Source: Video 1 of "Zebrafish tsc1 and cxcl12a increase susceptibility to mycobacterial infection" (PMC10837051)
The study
The authors infect zebrafish embryos with Mycobacterium marinum, a natural fish pathogen, and test what the microRNA miR-126 does in the host response by knocking it down with an antagomiR injected at the single-cell stage.

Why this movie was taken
It is the control for time-lapse imaging of macrophages around a local infection. The frames are labelled "scramble control", meaning the embryo received a scramble control instead of the miR-126 antagomiR. It carries Tg(mfap4:turquoise), which marks macrophages (shown in magenta); fluorescent M. marinum is shown in green. Bacteria (about 200 CFU) were injected into the trunk at about 1.5 days post fertilisation, a site chosen to be away from the caudal haematopoietic tissue. The embryo was mounted in agarose and imaged live at 28°C. Single panel; the printed clock (hours:minutes post infection, hpi) runs from 00:00 to 23:55 over 389 frames, so about 3.7 min per frame on average. Scale bar 100 µm.

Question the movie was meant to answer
How do the number and position of macrophages around the injected bacteria change, if at all, over the first day in a control embryo?

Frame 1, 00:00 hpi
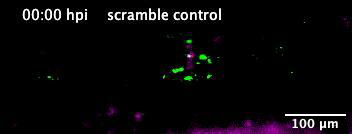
The trunk of this embryo holds a fresh deposit of *M. marinum* that its macrophages have barely begun to meet. At about 1.5 days post fertilisation, defence is entirely innate: lymphocytes are not yet working, so macrophages and neutrophils (unlabelled here) must find the bacteria. In other zebrafish work, macrophages crawl through tissue toward bacterial products and damage- or host-derived chemokines and engulf mycobacteria, which can survive inside them; the infected cells then draw in more macrophages and seed granulomas. Because the site lies away from the caudal haematopoietic tissue, macrophages gathering there should mostly have travelled in. With scrambled antagomiR, miR-126 should be intact, so this embryo sets the baseline for recruitment.

At 00:00 hpi the bacteria form several compact clumps within roughly 100 µm, with a few specks farther along the trunk, probably spread by the injection. Mfap4 reporter is sparse among them: one faint streak touches a small spot where both signals overlap, which could be an early-contacting macrophage but is too blurred to show uptake. Two rounded, mfap4-positive cells lie apart from the deposit, probably resident or patrolling macrophages. The broad band along the embryo's edge resolves no single cells and may be yolk autofluorescence, so I would not count it as macrophages.

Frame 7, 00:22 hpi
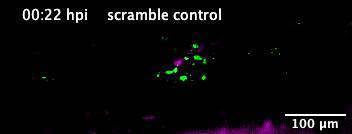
At least one macrophage is already probing the deposit, though the number of macrophages there has not clearly risen. Between 00:00 and 00:22 hpi the mfap4-positive cell repeatedly stretches and shortens among the clumps, ending compact beside one end of the elongated clump. Such shape cycling fits actin-driven protrusion and retraction, but contact is not yet uptake: the clump keeps its size and outline. The small spot that overlapped this cell at 00:00 stays in place as the cell body shifts away, so that overlap was at most a passing contact.

The uppermost clump moves about 20 µm relative to its neighbours, mostly between 00:11 and 00:14, with faint mfap4 signal alongside. *M. marinum* lacks flagella, so a phagocyte probably carried or pushed it, possibly an unlabelled neutrophil.

Of the two distant macrophages, one fades from view and the other elongates and shifts along the trunk without approaching the bacteria, which looks more like patrolling than recruitment.

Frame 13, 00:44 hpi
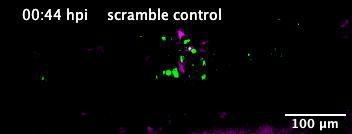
Macrophages now appear to be arriving at the deposit. A second bright mfap4-positive cell forms at the deposit's dorsal-looking margin between 00:29 and 00:33 and stays, changing shape, through 00:44. Fainter ones flank it, but several cells and the clump outlines switch abruptly at 00:29, partly revert at 00:33 and return, so focus shifts inflate the apparent count. The new bright cell persists across both views, making real recruitment likely, perhaps from deeper tissue. Such focus shifts could also explain the distant macrophage that I said faded earlier.

The first macrophage stays near the clumps, then elongates and shifts about 10 µm to lie along the bacterial row by 00:44. Small overlaps at 00:33 and 00:40 suggest contact, though not proven uptake.

The bacteria are being rearranged too: one rounded clump moves about 15 µm, mostly between 00:25 and 00:33, and joins the elongated clump. It carries no clear mfap4 signal while moving, so an unlabelled neutrophil or a dim macrophage probably transports it.

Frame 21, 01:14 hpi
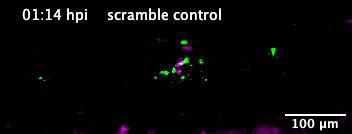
Phagocytes are now both working on the deposit and spreading it. About three mfap4-positive bodies stay among the bacteria through most of the interval, up from one at the start, which strengthens the case for recruitment. The dorsal-looking macrophage goes from elongated to round, then moves roughly 20 µm inward to lie beside a clump. A central macrophage keeps a small bacterial overlap from 00:59 to 01:14 while changing shape, so attachment or uptake is more likely than a passing contact, though overlap in depth remains possible.

Meanwhile one bacterial mass appears to separate from the elongated clump by 00:55. It leaves the deposit at about 10 µm/min between 00:59 and 01:10, then turns, ending some 150 µm away along the trunk. Non-flagellated mycobacteria cannot travel like this, and the mass carries no clear mfap4 signal. Its speed suits a neutrophil, as measured in other zebrafish work, although a weakly labelled macrophage could also be the carrier.

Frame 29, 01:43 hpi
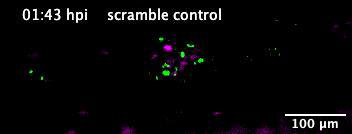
Macrophages rearrange quickly within the deposit while phagocytes go on carrying bacteria away. A faint mfap4-positive cell stands on one flank of the deposit from 01:28 to 01:43, consistent with another arrival, although similar faint signal showed there around 00:55–01:02. The dorsal-looking macrophage rounds up by 01:25, then stretches across the deposit at 01:32 and gathers itself on that flank by 01:36, about 35 µm away. The elongated intermediate makes this a real crossing, at 4–5 µm/min, brisk macrophage crawling. Several clumps change outline together at 01:39, so a focus shift may still alter the apparent number of cells.

The central macrophage overlaps bacteria broadly at 01:25, but by 01:32 they form a separate round clump beside it. This weakens my earlier case for uptake: probably it attached and let go, or the two overlapped only in depth. It reaches back to a clump with a long process at 01:39.

The first exported mass keeps going at about 13 µm/min and is still visible at 01:21, some 250 µm from the deposit, before leaving view. A second leaves the opposite side by 01:25, slows until 01:32, then speeds up to about 12 µm/min, ending near the distant specks. Having no overlapping mfap4 signal, it probably also rides in a neutrophil.

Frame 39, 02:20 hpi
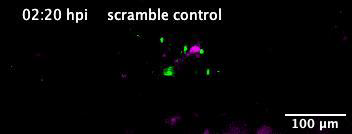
The deposit's most active macrophage appears to have moved to a new group of bacteria, while total recruitment has not clearly risen. The brightest mfap4-positive cell sends a process inward at 01:51, and by 01:58 a bright cell sits between two bacterial spots about 35 µm away. That would need 4–5 µm/min, the pace of its previous crossing; but a second mfap4-positive body already lay near those spots at 01:51 and the focal view switches at 01:54, so that neighbour may have brightened instead. The cell then holds position, overlapping the outer spot at 02:09 and 02:13, before elongating with a thin trailing extension toward the largest clump at 02:20. The repeated overlap supports attachment, but the spot is distinct again by 02:20, so uptake remains unproven.

A fainter macrophage on the opposite flank may be leaving: mfap4 signal appears progressively farther out at 02:02, 02:09 and 02:16, then slightly nearer at 02:20. It is absent at 02:13, and focus also shifts at 02:20, so one wandering cell is likely but not certain.

The second exported mass is gone by 01:51, while its stationary neighbour stays. Another bacterial mass lies outside the deposit at 02:20, possibly newly carried there or simply brought into focus.

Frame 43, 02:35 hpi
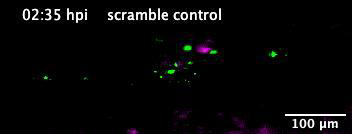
The bright macrophage now appears to be moving its bacterial cargo. Its trailing extension is gone by 02:24, consistent with rear retraction. Measured against the neighbouring clump, the cell and the bacterial spot at its outer side then shift together, the spot by roughly 15 µm, mostly by 02:31. They overlap at 02:24 but the spot later lies at the cell's edge, so this supports firm attachment, perhaps partial uptake, more than the earlier overlaps did.

On the opposite flank, the departure I suspected gains support. A faint signal moves outward by about 65 µm between 02:24 and 02:35 (5–7 µm/min), with mfap4 and bacterial signals side by side at 02:31. A weakly labelled macrophage may be spreading bacteria too, not only neutrophils.

Another spot moves inward without clear mfap4. At 02:35 many specks and a distant bacterial mass appear together as clumps change outline, so refocusing probably reveals them. Macrophage recruitment has not clearly increased.

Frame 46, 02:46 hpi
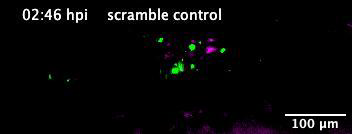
Phagocytes are moving bacteria both away from and toward the deposit. On the flank opposite the bright macrophage, a small bacterial spot travels about 30 µm farther out between 02:39 and 02:46, at 3–5 µm/min, with mfap4 signal beside it at 02:42. This macrophage-like pace strengthens the case that some macrophages carry bacteria outward. On the other side, the distant mass lies about 55 µm nearer at 02:39, then is no longer identifiable. If it is one mass, its roughly 15 µm/min and lack of mfap4 signal suit an unlabelled neutrophil.

The bright macrophage reaches toward the largest upper clump at 02:39, retracts, and shifts slightly outward with a second mfap4 patch beside it, either its own lobe or a neighbour. A gap opens between it and its supposed cargo at 02:39 and again at 02:46, so "firm attachment" was too strong.

The lower bacterial group enlarges within minutes, too fast for mycobacterial growth; regrouping or refocusing is likelier. Faint mfap4 patches remain among the bacteria, without clear new recruitment.

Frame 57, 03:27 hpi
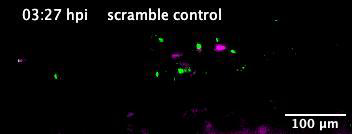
Bacteria keep being shuttled, and traffic now runs clearly both ways, while macrophage recruitment stays flat at about three bright mfap4-positive bodies. The lower group shrinks by 02:53 as a separate mass appears on the bright macrophage's side. This mass travels about 115 µm by 03:01 (about 16 µm/min) before disappearing, and the same speed would place its origin near that group. Without mfap4 signal, a neutrophil is again the likely carrier.

On the opposite flank, another mass moves out about 40 µm between 03:12 and 03:16, is still out at 03:23, then lies back beside the deposit at 03:27. At 11–14 µm/min this too is faster than the macrophages here crawl, so a neutrophil that turns back is likelier than a macrophage, and leaving is not always permanent dispersal. Farther along the trunk, a spot leaves its stationary neighbour and wanders, carrying overlapping mfap4 signal from about 03:16 to 03:27. This fits a patrolling macrophage with bacteria.

The bright macrophage rounds up and holds position, while a small bacterial spot drifts roughly 20 µm to its margin without clear uptake. A diffuse, stretched macrophage becomes compact near the lower group by 03:27. The macrophage beneath the upper clump dims, leaving faint mfap4 signal against it, so contact persists or focus changed.

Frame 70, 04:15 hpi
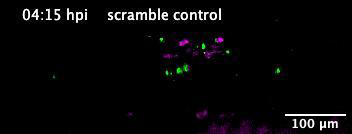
Recruitment from a distance is now directly visible: one mfap4-positive macrophage crawls along the trunk toward the deposit, covering about 110 µm between 03:30 and 04:07 (3 µm/min). This steady approach suggests guidance, probably by chemokines or bacterial products. It is lost from view at 04:15, still some 70 µm short of the nearest bacteria when last seen. Within the deposit, a second bright macrophage appears beside a small bacterial spot by 04:15. Faint signal was there from 04:00, so it probably came from nearby or deeper tissue. With a diffuse central signal, local bodies number about four, a tentative rise.

The original bright macrophage stretches at 03:34, passes beneath the upper clump and parks about 60 µm away by 04:00. The clump stays put, so contact brought no uptake or carriage.

A bacterial mass makes a round trip on the opposite flank: about 170 µm out between 03:38 and 03:53, a turn beside a stationary speck, then back to the deposit by 04:15, at up to 15 µm/min and without mfap4 signal. This fits a neutrophil that reverses. Another mass leaves the deposit on the side the macrophage is approaching from after 04:00.

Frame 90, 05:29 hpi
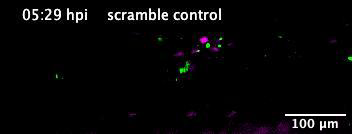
The macrophage that was crawling in from along the trunk now reaches the deposit, and macrophages gather more tightly around the upper bacterial clump. The incoming cell comes back into view by 04:19, covers a further 90 µm or so at about 4 µm/min, and at 04:44 a bright mfap4-positive body stands beside the clump where its path leads. It is faint for part of the way, but the steady path makes true recruitment the best reading. Separate mfap4-positive patches near the bacteria now average five or six, against about four before 03:30, a modest rise.

The original bright macrophage sits off to one side until 04:52, stretches toward the clump from 04:56, and mfap4 signal lies against the clump by 05:21. The bright round cell there at 05:29, about 40 µm from where it started, is therefore probably the same cell crawling back. The second bright macrophage leaves its bacterial spot by 04:26 while the spot stays, so that contact brought no lasting uptake. A small spot carrying both signals persists among the macrophages from 05:03 to 05:29, making it a better candidate for internalised bacteria, though not proof.

The lower bacterial group rounds up by 04:41 beside an mfap4 patch, then stretches again by 05:29. Export continues: several masses leave after 04:22, and one moves about 65 µm outward after 05:03, at 2–3 µm/min, a macrophage-like pace but without clear mfap4 signal.

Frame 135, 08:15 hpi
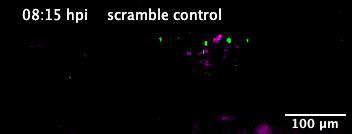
Macrophages now hold one part of the deposit while the other breaks up. One bright mfap4-positive cell, probably the same throughout, stays beside the upper clump as both shift along the trunk, partly with the surrounding tissue. It reaches toward the clump at 07:20 and retracts by 07:46; the clump remains bright and separate, so prolonged contact has not visibly become uptake.

The lower bacterial group stays compact until about 06:28, is in pieces by 06:43, dim and speckled by 07:20, and nearly gone by 08:15, with a faint macrophage just above its remnants. Its bright bacterial area falls by about nine tenths over this interval, capping a decline under way since the first hour. The upper clump keeps its brightness, arguing against bleaching or general fading. Phagocytes probably dispersed the group, since masses have been leaving for hours, though some killing or movement out of focus could contribute.

Overlap falls within a flank macrophage at 06:54, suggesting uptake, but is not evident in the similarly placed cell at 07:20. Because some distant specks also show both signals, autofluorescence may explain part of this and my earlier small-spot candidate. Local mfap4-positive bodies number about five or six at 07:20 and roughly five, mostly faint, at 08:15: at most modest recruitment.

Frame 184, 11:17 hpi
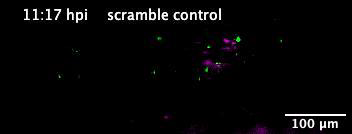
The remaining bacteria are now held at two macrophage-associated sites while traffic continues, with no clear net recruitment. Beside the upper clump, the bright mfap4-positive macrophage rounds up and stays within about 20 µm until 10:47, then becomes irregular, with mfap4 patches reaching the clump by 11:17. This could be one cell spreading or a neighbour joining it. The clump gains a small satellite by 10:17, probably delivered bacteria or rearrangement, and uptake remains unproven.

Lower down, diffuse mfap4 signal strengthens and elongates, and bacteria reappear beneath it, including a discrete spot at 11:17. They cover only about a tenth of the lower group's earlier bright area, so most of that group really has dispersed, died or sunk out of focus, and the macrophages are attending a remnant.

One bacterial mass leaves the deposit at about 08:33, flanked at that moment by mfap4 signal, and crawls outward some 140 µm by 10:17, at a macrophage-like 1–2 µm/min. Mfap4 signal beside it is only faint and intermittent on the way, with a clearer patch at 10:47, suggesting but not proving a macrophage carrier. On the opposite side, a faint macrophage seems to move away after 09:44. About five local bodies at 11:17 fit a plateau with turnover.

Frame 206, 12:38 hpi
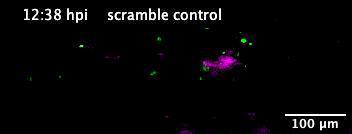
The macrophages are now consolidating into one cluster over the lower bacteria, apparently by relocating within the deposit. The bright mfap4-positive cell is still beside the upper clump at 11:31, stretches toward the lower site by 11:43, and crawls slowly until 12:12. It then joins the lower mfap4 mass by 12:23, about 35 µm from its start, and the mass is brightest where it arrives. The upper clump stays behind, bright and intact. Hours of contact therefore brought no wholesale uptake, and my "two macrophage-associated sites" no longer holds.

The lower mass had already brightened and become two-lobed by 12:12, so at least one other cell probably moved in or rose into focus. By 12:38 it spans about 60 µm, with bacterial specks at its edges. Pale spots inside it at 11:57 and 12:23 could be internalised bacteria or autofluorescence. Chemokines from infected cells probably drive this clustering, which might be an early step toward a granuloma. Merged outlines prevent a reliable count, so more signal need not mean more macrophages.

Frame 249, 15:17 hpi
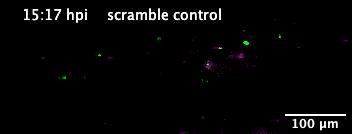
The macrophage cluster over the lower bacteria proves transient: it spreads out and loosens within about two hours, so my suggestion of an early step toward a granuloma loses support. The mfap4-positive mass extends along the trunk by 13:04 and spans about 85 µm at 13:30. It separates into at least two parts by 13:56, one bending toward the upper clump, and dims to two small patches by 15:17. The upper clump stays bright, so there is no general loss of signal, but macrophages leaving, thinning, dropping out of focus or even dying would look alike. Small mfap4-positive bodies farther along the trunk at 13:56 and 14:25 could be departing cells, though they cannot be traced back to the cluster.

Pale specks combining both signals stay at one end of the mass as it breaks up, making internalised bacteria more plausible, although autofluorescence remains possible.

The upper clump's satellite drifts from about 10 to 65 µm away by 14:51, at roughly 0.4 µm/min. This is far slower than the earlier exports and suggests a sluggish phagocyte or tissue movement.

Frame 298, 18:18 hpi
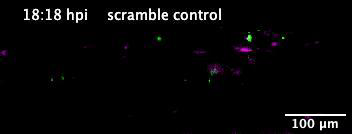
Macrophages are regrouping, now around the upper bacterial clump that the earlier cluster left behind. An mfap4-positive cell about 20 µm away extends a process to it by 15:47. By 16:16 two mfap4 bodies flank the clump, and the larger one strengthens to span about 35 µm by 16:46. The clump stays bright throughout, so refocusing alone explains this poorly; recruitment or return from nearby is likelier, probably driven by chemokines. This weakens macrophage death as the main reason for the earlier thinning.

After 17:19 the large mass narrows to a cell lying along the trunk, still about 20 µm away. The smaller body shrinks to a pale overlap at the clump's side, suggesting attachment or partial uptake, though bulk engulfment is not evident.

At the lower site bacteria reappear, peak around 16:46–17:19 and dim again; refocusing or phagocyte rearrangement is likelier than growth. A speckled mfap4 patch overlaps them at 18:18. Further macrophages appear on both flanks by 17:49, leaving about five or six local bodies: recovery to the plateau, not clear net recruitment.

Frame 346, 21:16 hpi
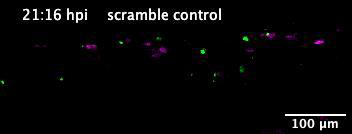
The macrophages regroup only briefly around the upper clump, then spread out along the trunk and begin to gather at another part of the original deposit. An mfap4-positive cell presses against the upper clump by 18:48 and signal remains beneath it until 19:47, but only a faint streak lies there at 20:46 and 21:16. The clump becomes more compact yet stays bright, so close contact again brought no bulk uptake.

The best evidence of uptake comes from a macrophage about 110 µm outside the deposit's outlying clump. Strong mfap4 and bacterial signals coincide in one cell there at 18:26–18:41 and again in a larger cell at 20:32–21:01, through changes of shape. Macrophages carrying bacteria are thus likely, although these need not be one cell.

At the lower site, the diffuse macrophage patch looks broader at 20:17 alone, when the focal view differs, and by 21:16 it has almost gone. A bacterial spot there probably persists without mfap4 signal, arguing against stable internalisation.

Some macrophages now lie 35–120 µm beyond the upper clump, the nearest overlapping a bacterial spot, a candidate for uptake. Others reach the outlying clump, which has held its place at the deposit's edge since the first minutes with only brief macrophage visits. Visits recur from 20:28, and from 21:12 mfap4 signal stays within 20 µm of it. Whatever drew them may have started late, or a carrier may have brought new bacteria near.

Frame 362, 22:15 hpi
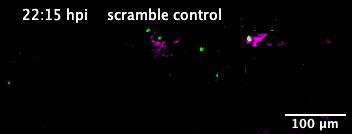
A macrophage has now returned to the upper bacterial clump and made its closest contact with it since about 17:00, while others build up at the outlying clump. The nearest mfap4-positive cell starts about 40 µm beyond the upper clump. After 21:46 it extends toward it, reaching it by 22:04, and the signal then spans about 35 µm. A neighbour may have joined, since one cell rarely brightens and enlarges this fast. By 22:15 the clump, previously free of mfap4 signal, overlaps it. That suggests the macrophage is wrapping or engulfing it, though overlap in depth would look similar. The uptake candidate I named at 21:16 weakens: its pale spot trails the advancing cell and is no longer distinct by 22:04.

At the outlying clump, mfap4 signal stays within 20 µm throughout, as several patches that spread and draw together against the bacteria. The lower site's bacteria dim without mfap4 signal, through dispersal or defocus. Another mass travels about 85 µm outward in bursts of 2–3 µm/min, a macrophage-like pace, but its carrier is unseen.

Total mfap4-positive area rises several-fold, to about 700 µm², roughly twice its level during most of the first eight hours. Cells brightening, spreading or coming into focus could contribute, but with gathering at two foci at once, new recruitment is now a serious possibility.

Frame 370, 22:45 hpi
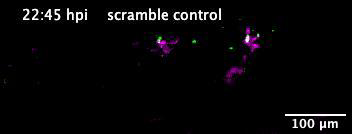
The macrophage group at the upper bacterial clump now splits: one part holds the bacteria while another seems to crawl off toward the lower site. Mfap4 signal surrounds the clump by 22:19 and still overlaps it at 22:45, so the engulfment reading gains support. At 22:41, however, part of the clump is distinct along the cell's edge, fitting attachment or incomplete uptake.

A lobe extends from the group at 22:26, separates by 22:30, and mfap4-positive bodies trail toward the lower site by 22:41. This favours at least two cells having been present at 22:15. A curved macrophage lies about 60 µm from the clump at 22:45; crawling at 2–5 µm/min could explain it, though a smaller patch remains halfway, so it may be another cell coming into focus. The lower bacterial spot is lost as it arrives, without visible uptake.

At the outlying clump, macrophages draw together against the bacteria, which gain partial mfap4 overlap, and they send a process along the trunk. Total mfap4-positive area keeps climbing, to above 1,200 µm², more than three times its usual early level. Macrophages thus keep moving between foci, but on top of that a real local build-up is likely, made by cells arriving from nearby or from deeper tissue.

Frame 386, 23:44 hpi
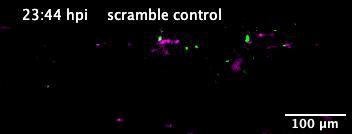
The macrophage build-up peaks, and then the cells let go of the upper bacterial clump again, so the engulfment I favoured at 22:15 and 22:45 now looks more like temporary wrapping. Total mfap4-positive area is greatest around 23:11, at about 1,400 µm², higher than at any earlier time and about four times the level of the first eight hours. Mfap4 signal still encloses and overlaps the clump at 23:03. By 23:14 it forms a curved body along one side, and by 23:26 a lobe stretches about 20 µm outward along the trunk. Only a thin halo is left at 23:33 and a small rim at 23:44. The clump emerges bright, so a retained rim of contact is possible, but bulk uptake is not supported. Thin mfap4 streaks 20–65 µm farther along may be the departing cell, though focus changes prevent tracing it.

The lower macrophage rounds up and creeps about 15 µm toward the clump. A bacterial spot lies against it until 23:26, then fades without clear uptake. At the outlying clump, by contrast, the macrophages stay: an elongated body keeps partial overlap with the bacteria, with dimmer signal beside it.

The hold at one focus is thus transient while that at another persists. Merged outlines prevent a reliable count, but the late gathering is too large to dismiss as turnover alone.

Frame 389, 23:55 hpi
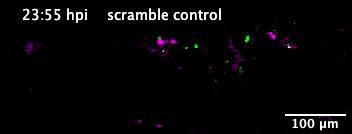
The macrophages end the first day still patrolling between bacterial foci, with one focus firmly occupied. The lower mfap4-positive cell changes from compact to stretched, and by 23:55 hpi a faint process reaches about 45 µm past the upper clump, some 25 µm to its side. This fits scanning more than uptake; bacterial specks beside the cell body also remain separate.

The upper clump loses its last mfap4 rim after 23:48 and stays bright, strengthening the case for temporary wrapping. The macrophage beyond it lengthens, then gathers up at its far end, shifting about 20 µm away at roughly 2 µm/min. This extend-and-contract cycle supports real crawling, probably driven by front actin assembly and rear contraction. A farther macrophage keeps its overlap with a bacterial spot, so uptake there is possible. At the outlying clump, the elongated macrophage becomes two-lobed and brightest against its bacteria, after more than two and a half hours of unbroken presence there.

About three or four macrophages remain around the upper clump and lower site, with more at the outlying clump, and total mfap4-positive area is still about twice its early level though falling. This control thus shows modest early recruitment, repeated redistribution, and a larger late gathering whose fate lies beyond the movie, with bacteria persisting.

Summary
In this embryo, macrophages find the *M. marinum* by crawling, probably guided by chemokines and bacterial products, and repeatedly contact, leave and revisit them. About one mfap4-positive cell lies among the bacteria at 00:00 hpi and about three by 01:14. One macrophage crawls roughly 200 µm along the trunk from 03:30 and appears to reach the upper clump by 04:44; about five or six bodies are present by 07:20. From 00:55, bacterial masses leave and sometimes return, the fastest without mfap4 signal, so unlabelled neutrophils may carry them. Bright bacterial area falls by about 70% in the first eight hours, mostly as the lower group breaks up, while the upper clump keeps its brightness; dispersal, killing and defocus cannot be separated. Macrophages merge over the lower bacteria at 12:23–12:38, loosen by 15:17, regroup at the upper clump by 16:46 and spread by 21:16. They then gather at two foci: they enclose the upper clump from about 22:15 to 23:03 and release it, but stay at an outlying clump from 21:12 to the end. The upper clump stays bright, so bulk uptake there is not supported.

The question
The movie answers this partly. Macrophages near the bacteria rise modestly, from about one (00:00) to three or four (01:14) and five or six (05:00–07:30). They then fluctuate and redistribute. In the last two hours they increase again: total mfap4-positive area peaks near 23:11 at about four times its level in the first eight hours, and is still about twice that level at 23:55. Brightening, spreading and focus affect area, and merged outlines prevent exact counts. Positions change clearly: among the clumps early, merged over the lower bacteria at 12:38, around the upper clump at 16:46–18:18, and split between the upper and outlying clumps late. Early recruitment and a late gathering are therefore likely; a steady accumulation is not seen. One control embryo cannot show what miR-126 does.

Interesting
1. *Bacteria travel without visible macrophages.* Masses move at up to about 18 µm/min from 00:55, sometimes reversing, while macrophages here crawl at 2–5 µm/min. Neutrophils may spread infection before macrophages contain it. Transport by a host cell is likely; the carrier's identity is only moderately supported. Slower carriers with both signals (18:26–18:41, 20:32–21:01) show that macrophages probably carry bacteria too; in other zebrafish work infected macrophages leave granulomas and seed new ones (PMC7289964). Test with an mpx or lyz neutrophil reporter, then neutrophil depletion.

2. *Repeated contact leaves the upper clump outside.* Macrophages stay beside it for hours before 12:12, flank it at 15:47–18:00 and enclose it around 22:15–23:03, yet it emerges bright. Aggregates may be too large or resistant to engulf. Confidence is moderate, because partial uptake could be missed. Test with fast confocal stacks, a macrophage membrane marker and acid-sensitive bacteria, comparing clumped with dispersed inocula.

3. *One clump of the original deposit is ignored, then occupied.* An outlying clump holds the same place from the first minutes. Macrophages come within 20 µm only at 01:36–01:47 and fleetingly otherwise, until 21:12, when they arrive and stay. It may begin signalling late, lie in another tissue layer, or be noticed only when arriving cells bring bacteria. The timing is well supported, the cause is not. Test by photoconverting macrophages at the main site, imaging depth, and blocking candidate chemokine receptors such as Ccr2.

